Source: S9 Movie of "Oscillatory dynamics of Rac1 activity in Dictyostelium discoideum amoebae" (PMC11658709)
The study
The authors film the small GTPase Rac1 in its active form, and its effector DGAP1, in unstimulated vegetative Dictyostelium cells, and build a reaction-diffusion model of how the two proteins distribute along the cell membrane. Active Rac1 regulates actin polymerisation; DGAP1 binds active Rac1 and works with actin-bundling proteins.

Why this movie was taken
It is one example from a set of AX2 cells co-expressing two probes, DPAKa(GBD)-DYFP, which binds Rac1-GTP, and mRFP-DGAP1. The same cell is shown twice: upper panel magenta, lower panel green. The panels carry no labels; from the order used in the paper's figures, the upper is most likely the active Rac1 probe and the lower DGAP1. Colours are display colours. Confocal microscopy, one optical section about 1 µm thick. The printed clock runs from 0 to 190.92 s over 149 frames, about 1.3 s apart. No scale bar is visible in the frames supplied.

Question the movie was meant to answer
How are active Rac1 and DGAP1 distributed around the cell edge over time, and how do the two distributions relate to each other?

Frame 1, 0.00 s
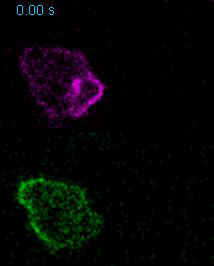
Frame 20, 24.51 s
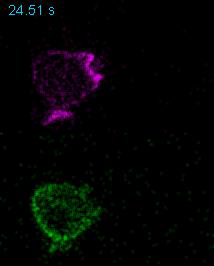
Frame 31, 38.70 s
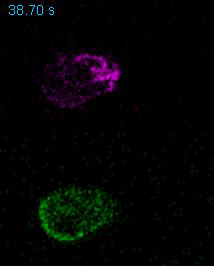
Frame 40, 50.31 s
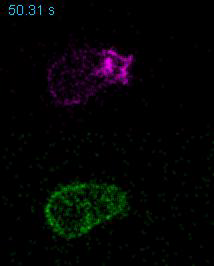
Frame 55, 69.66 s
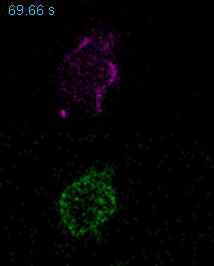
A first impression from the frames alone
A new active-Rac1 front is born at a cortical corner that had just become rich in DGAP1. Frames: DGAP1 builds up around the lower end by about 15-16 s. Within about 5 s a Rac1-rich foot pushes out there, joined to the body by a narrow neck with DGAP1 at its base. It is gone by 33-34 s. Most later fronts arise where DGAP1 is sparse, so this is the opposite of what simple inhibition by DGAP1 predicts. Established: DGAP1 binds Rac1-GTP. Inference: DGAP1-rich cortex could hold Rac1-GTP hidden from the probe, and its local release could seed a front. Alternatively the front starts in a small DGAP1-poor gap, or bundled cortex fails mechanically at a sharp corner.

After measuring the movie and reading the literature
Rac1-rich foot starts where DGAP1 is average
A short-lived foot rich in active Rac1 does appear at the bottom of this amoeba, but its starting point was not rich in the partner protein DGAP1, and in two of the three films that could be scored new Rac1 patches mostly began where DGAP1 was low.

The tests that would settle the cause could not be run: a z-stack at this corner, a reporter of DGAP1-bound Rac1, and birth sites in cells without DGAP1. What follows concerns where DGAP1 was, not why the foot formed.

The first reader saw a Rac1-rich foot arise at a corner that had just filled with DGAP1. The foot is real: blurred at frames 14-16, bright at 17-22, gone by 26. The DGAP1 build-up is also real but lies beside it. On the lower-right flank DGAP1 rises from 1.26 to 2.24 times cytosol after the earlier Rac1 front leaves. At the tip the rise, 1.64 to 1.99, is borderline (p = 0.057), and the tip ranks only 0.39-0.50 around the edge just before the foot; the rear ranks about 0.85. The foot's site held more DGAP1 than only 12% of its Rac1-free control sites.

The same measure was applied to all detected Rac1 onsets. DGAP1 2-10 s beforehand was below the control median in 8 of 8 births in S9, 18 of 20 in S8 and only 2 of 5 in S7; S10 had none to score. Because a birth beside an existing front would be DGAP1-poor anyway, I kept only the 15 with no Rac1 nearby: 14 were below. So the low-DGAP1 rule holds in two of three scorable cells. S7 does not show it, and three cells are too few to speak for the strain.

Why the foot appeared is open. Faint signal outside the contour at this corner exists in Rac1 from frame 1, and in DGAP1 over frames 3-13, and the patch sharpens as it brightens, as expected if a protrusion came into focus. But the Rac1 excess shrinks from 6.9 against 2.4 to 7.1 against 4.7 when controls come from a wider window, and clear haze precedes only 2 of 8 births in this cell. I give out-of-plane entry about 50% and a new in-plane pseudopod about 40%.

The nearest paper is the source itself. It reports the anti-correlation, the return of DGAP1 after Rac1 and Rac1 patterns in DGAP1/GAPA knock-outs, and its model lets Rac1-GTP stay on the membrane after leaving DGAP1. It does not show this foot in what I read. Swept-back Rac patches in wild-type cells are described elsewhere. What is left as new is a small birth-site count that follows the known relation, plus one contrary onset in S7. Release of hidden Rac1-GTP is unsupported, though these probes could not see it.

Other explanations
(1) A new in-plane pseudopod from a site of average DGAP1, in line with the anti-correlation: about 40%. For: Rac1 rises about threefold within 3-4 frames. Against: earlier faint signal. 
(2) DGAP1-rich cortex hides Rac1-GTP and its release seeds the front: about 4% for this event. Against: tip rank 0.39-0.50; 28 of 33 births below their own control median. For: borderline tip rise (p=0.057), S7 frame 9, and a model route in which Rac1-GTP stays on the membrane when its DGAP1 complex dissolves. Hidden Rac1-GTP cannot be seen with these probes, so this is unsupported, not excluded. DGAP1/GAPA knock-out cells still show Rac1 rotations and oscillations (S7 Fig), so DGAP1 is not needed for Rac1 patterns in general; that does not test birth sites.
(3) Mechanical failure of bundled cortex at a corner: about 6%; tension and bundling not measured.
(4) A narrow DGAP1-poor gap: fits 1; tip 1.99 against flank 2.24 at frames 13-15, not resolved at this noise.

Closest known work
Nearest: PMC11658709, the source (opened): same probes and cell; anti-correlation (median r -0.30 in 29 rotating or oscillating cells, -0.48 in 6 polarized) and later DGAP1 return. Left as new: only a count of DGAP1 in the seconds before Rac1 onsets, which is what that anti-correlation would lead one to expect. 
PMC6926487 (opened, passages): wild-type cells occasionally show active Rac at the rear, mostly as pseudopods swept from the front; same kind of off-front patch, no DGAP1. 
PMC7465517 (opened, passages): pseudopods inhibited in the contractile cortex; other IQGAP. 
PMC2668753, PMC2920832 (abstracts only): ordered and de novo pseudopods. PMC13299636, PMC3296274 (abstracts only): IQGAP reviews.

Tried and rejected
First kymograph included the foot in the mask (bottom DGAP1 rank 0.14-0.55 in frames 1-23); replaced by a DGAP1-based body contour, same conclusion. 
Lower birth threshold (1.4x median): S9 0.38 against 0.65, S8 0.39 against 0.67, but S7 0.61 against 0.58, 3 births. At that threshold the foot itself was not detected. 
Births beside an existing front could lower the pooled rank trivially; restricting to the 15 with no Rac1-positive site within 30 deg beforehand gave 0.35 against 0.57 (SD 0.06), 14 of 15 below their control median. Permutations treat births as independent, yet they come from three cells. 
Haze before births as a general sign: rejected, 2 of 8. 
Strong bleed-through is unlikely: the probes are anti-correlated in S7-S9 (r -0.29 to -0.41), positive in S10 (0.39).

